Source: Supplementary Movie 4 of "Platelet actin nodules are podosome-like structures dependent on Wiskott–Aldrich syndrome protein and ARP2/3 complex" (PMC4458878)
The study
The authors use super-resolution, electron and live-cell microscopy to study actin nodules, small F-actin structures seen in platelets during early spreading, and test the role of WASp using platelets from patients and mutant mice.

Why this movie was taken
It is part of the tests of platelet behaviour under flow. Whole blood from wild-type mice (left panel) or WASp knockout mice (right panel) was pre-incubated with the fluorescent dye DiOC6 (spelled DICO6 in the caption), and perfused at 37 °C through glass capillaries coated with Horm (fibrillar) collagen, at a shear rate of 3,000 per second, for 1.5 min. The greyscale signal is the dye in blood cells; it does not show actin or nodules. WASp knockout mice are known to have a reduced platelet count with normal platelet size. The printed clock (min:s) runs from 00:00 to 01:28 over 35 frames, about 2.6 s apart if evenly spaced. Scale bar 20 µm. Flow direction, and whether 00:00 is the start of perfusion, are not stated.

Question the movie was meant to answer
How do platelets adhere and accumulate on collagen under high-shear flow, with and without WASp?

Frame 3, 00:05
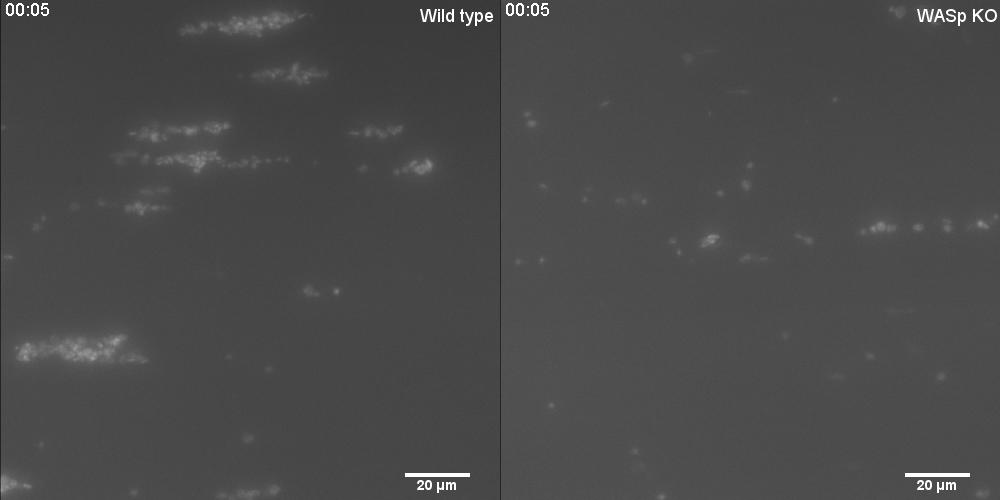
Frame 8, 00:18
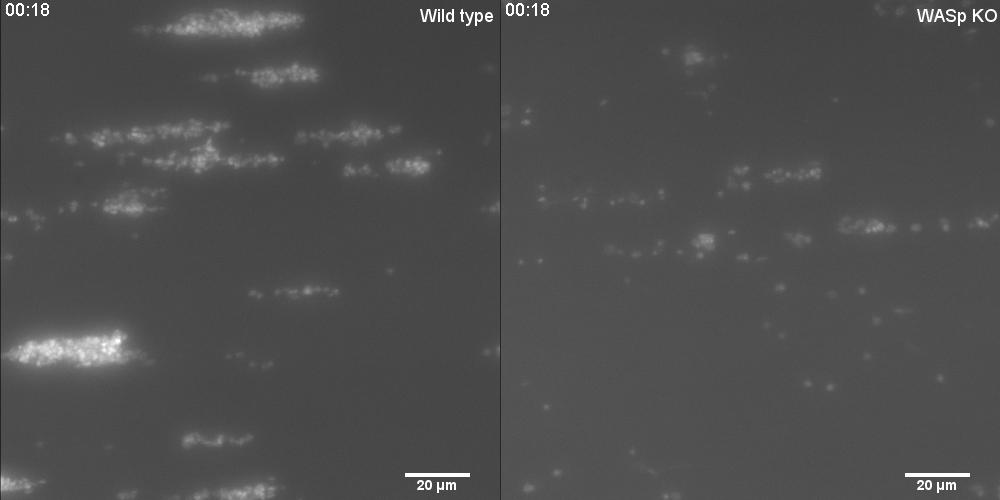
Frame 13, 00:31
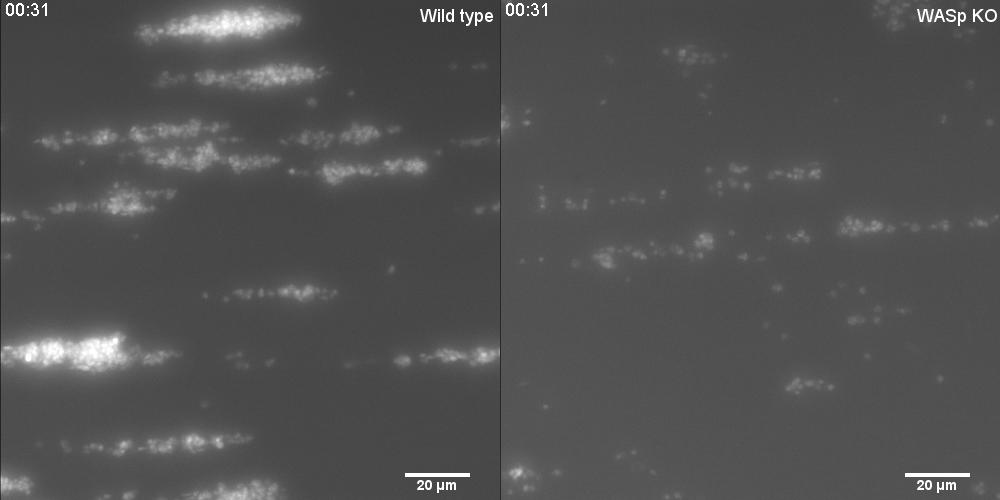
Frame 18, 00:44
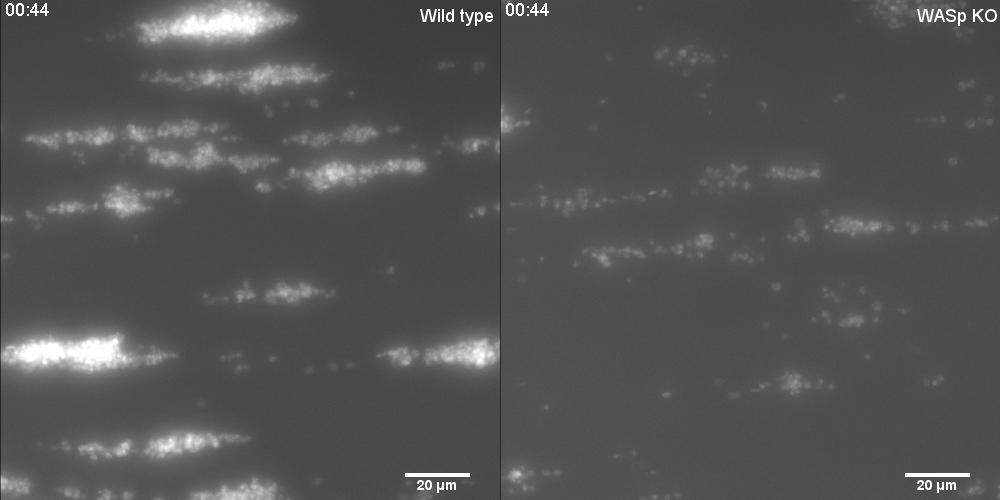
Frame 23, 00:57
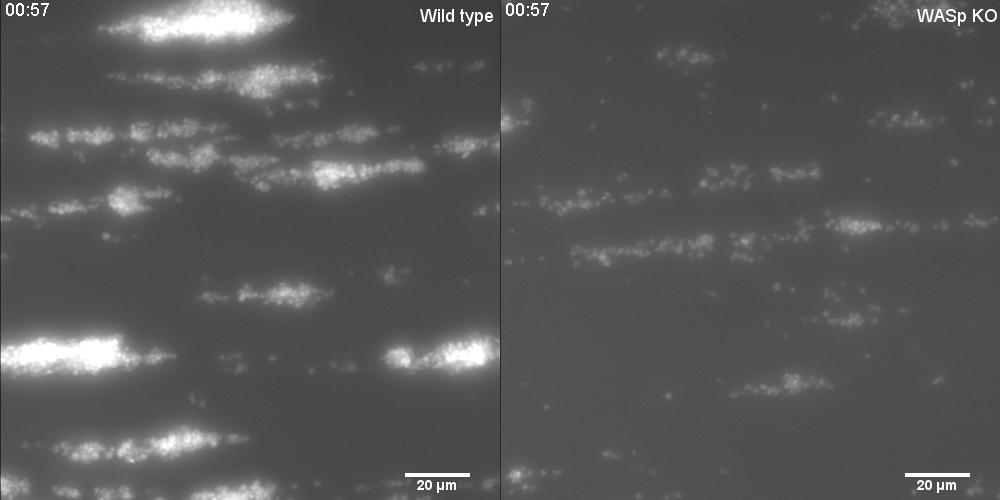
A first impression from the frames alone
WASp-null wall carries many more lone attached platelets than wild-type wall, despite the known lower platelet count. Seen: single cells are scattered over most of the null field from 00:05 to the end, while wide lanes between wild-type deposits stay almost empty. Established: WASp-null mice have fewer platelets. Inference: if supply alone limited the null deposit, first landings on bare wall should also be scarcer. The pattern instead suggests that capture on collagen is preserved while arrivals join earlier cells less often. Alternatives are that wild-type thrombi intercept passing platelets, that the null collagen coat is more uniform, or that halo and display scaling hide dim wild-type cells.

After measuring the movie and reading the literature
More lone platelets, but no faster landing overall
In this one pair of films, blood lacking WASp leaves roughly two to three times as many isolated platelets per area of open collagen-coated wall as normal blood, but over the whole film platelets land on open wall at about the same rate in both (69 against 62 landings), and what clearly differs is how slowly the deposits grow without WASp.

When blood runs fast over collagen, platelets first catch on fibres one by one and later arrivals pile up on them. The first reader saw many single cells on open wall in blood lacking WASp and nearly empty wild-type lanes, and inferred that catching is intact and joining is weak.

What cannot be tested comes first. Platelet counts are unknown, the collagen is not imaged, wild-type deposits existed before the clock starts, and there is one field per genotype. Cause is therefore open.

The static picture is largely real. Away from deposits, lone cells are about two to three times denser in the knockout (frame 12: 31 vs 7 cells, 16.8 vs 5.6 per 10,000 µm²), also when the panels are matched by cell number. A cruder isolation count shows little difference. Typical cells placed artificially in wild-type lanes were all recovered, but dim ones were partly lost late (65 vs 92 of 100).

The dynamic picture differs. Over the film, 69 lasting landings on bare wall in the knockout compare with 62 in wild type, 0.49 and 0.52 per 10,000 µm² per second. The first reader named equal rates as a refutation. The knockout excess is confined to frames 3-6 (29 vs 9 landings). Wild type already has 58 spots at frame 1 against 18, so its own early burst may precede the film. Landings favour places that become streaks in both panels (25/69 knockout, 31/62 wild type, several times chance), so collagen layout may shape the pattern.

Growth separates the panels most. From a matched start, halo-free signal rises 3.7-fold in six intervals in wild type and 1.7-fold in seven in the knockout. Yet cell by cell, joining is not clearly weaker: new neighbours per cell are equal early, and 33/60 knockout against 37/53 wild-type landings gain a neighbour (P=0.12). Low supply could slow growth too. Cells do not leave faster.

The fibrinogen film does not repeat the pattern; there the knockout attaches far fewer cells, although surface and shear both differ.

The paper already reports monolayers and small aggregates without WASp (Fig. 9), and that diluted wild-type blood still builds aggregates (Supplementary Fig. 8). It gives no landing counts, and says adhesion to collagen is less efficient. Monolayers without stacking are known when integrin αIIbβ3 is missing.

So the lone-cell excess is genuine in this field; preserved capture is plausible but unproven; the main conclusion is the paper's own.

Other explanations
A. STAGE OFFSET AND SITE EXHAUSTION. WT filled its good sites before the clock starts. For: 58 vs 18 peaks at frame 1; KO landing excess only in frames 3-6 (29 vs 9), then equal or lower. Against: at matched cell number (57 vs 65 peaks) KO lone density is still about threefold higher. About 0.6 for the early landing burst; compatible with the best explanation.

B. DIFFERENT COLLAGEN COAT IN THE TWO FIELDS. For: one field each, collagen not imaged; landings are enriched on future streaks in both (25/69 and 31/62), so fibres probably set the pattern; fibres vary between fields in Fig. 9 and Supplementary Fig. 8. The matched-number lone excess also fits this. Against: nothing decisive. About 0.4 as a substantial contributor.

C. WT THROMBI INTERCEPT PASSING CELLS. Against: WT bare rate does not fall as thrombi grow (0.46, 0.68, 0.47). About 0.15.

D. HALO OR DISPLAY SCALING HIDES WT CELLS. Against: typical cells recovered 400/400 beyond 3 µm, equal single-cell brightness. For: dim cells recovered only 65/100 in WT at frame 35 vs 92/100 in KO. About 0.05 as the whole cause, about 0.2 as a minor late contributor.

E. LOW PLATELET COUNT. Supply alone predicts fewer KO landings per bare area, not seen here (69 vs 62 events), and the paper's diluted WT blood (down to 282) still built aggregates. For: slower total growth is also what low supply gives, and no count is known for this film. About 0.1 for the whole pattern, about 0.4 as a contributor to slow growth.

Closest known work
NEAREST: PMC4458878 (source; passages, Fig. 9 and Supplementary Fig. 8 opened). Same movie, same main conclusion (monolayers and small aggregates without WASp, diluted-WT control). Left as new: only the bare-wall landing rate and lone-cell density, in one field pair.

PMC10443630 (passages opened): Glanzmann blood, or tirofiban, on collagen (Glanzmann at 1,000 per s) gives a platelet monolayer instead of thrombi. Same split between adhering and stacking; different molecule, species and shear; landing kinetics not in the passages read.

PMC6406922 (passages opened): RhoBTB3-null mouse blood with DiOC6 on collagen at 1,000 per s, with a fluorescence time course; coverage 8.9% vs 13.8% on collagen, unchanged on fibrinogen. Similar assay; the fibrinogen result is opposite to WASp loss; measures total accrual, not single landings.

PMC4109023 (passages opened): separates adhesion from aggregation over 52 surfaces; Glanzmann blood loses aggregation on most. WASp not among the patients listed.

PMC8819951 (passages opened): Wiskott-Aldrich patient blood over collagen with DiOC6, following granulocyte crawling.

PMC4332209 (h2-calponin): search opening only, not opened.

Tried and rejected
Nearest-neighbour isolation at a 3 µm cut gave little difference (107 vs 102); area-normalised counts are the main measure and both are reported. Landings without a lifetime rule (WT 105, KO 128; 1.07 vs 0.90 per 10^4 µm² per s) include 36-40% one-frame events, so 3 frames were required. 'KO cells let go sooner' not supported: dwell of at least 8 frames 0.29 WT vs 0.34 KO; lost within 10 frames 7/53 vs 10/60. Total-fluorescence growth (WT 242 to 1,166 platelet-equivalents in 6 intervals, KO 252 to 490 in 9) includes halo, so it was replaced by a halo-free measure, which lowers WT from 4.8 to 3.7 fold. 'KO landings mostly fall on future streaks' was first judged by eye; counting gave 25/69, so 'mostly' was dropped. Literature searches gave no WASp landing-rate measurement.

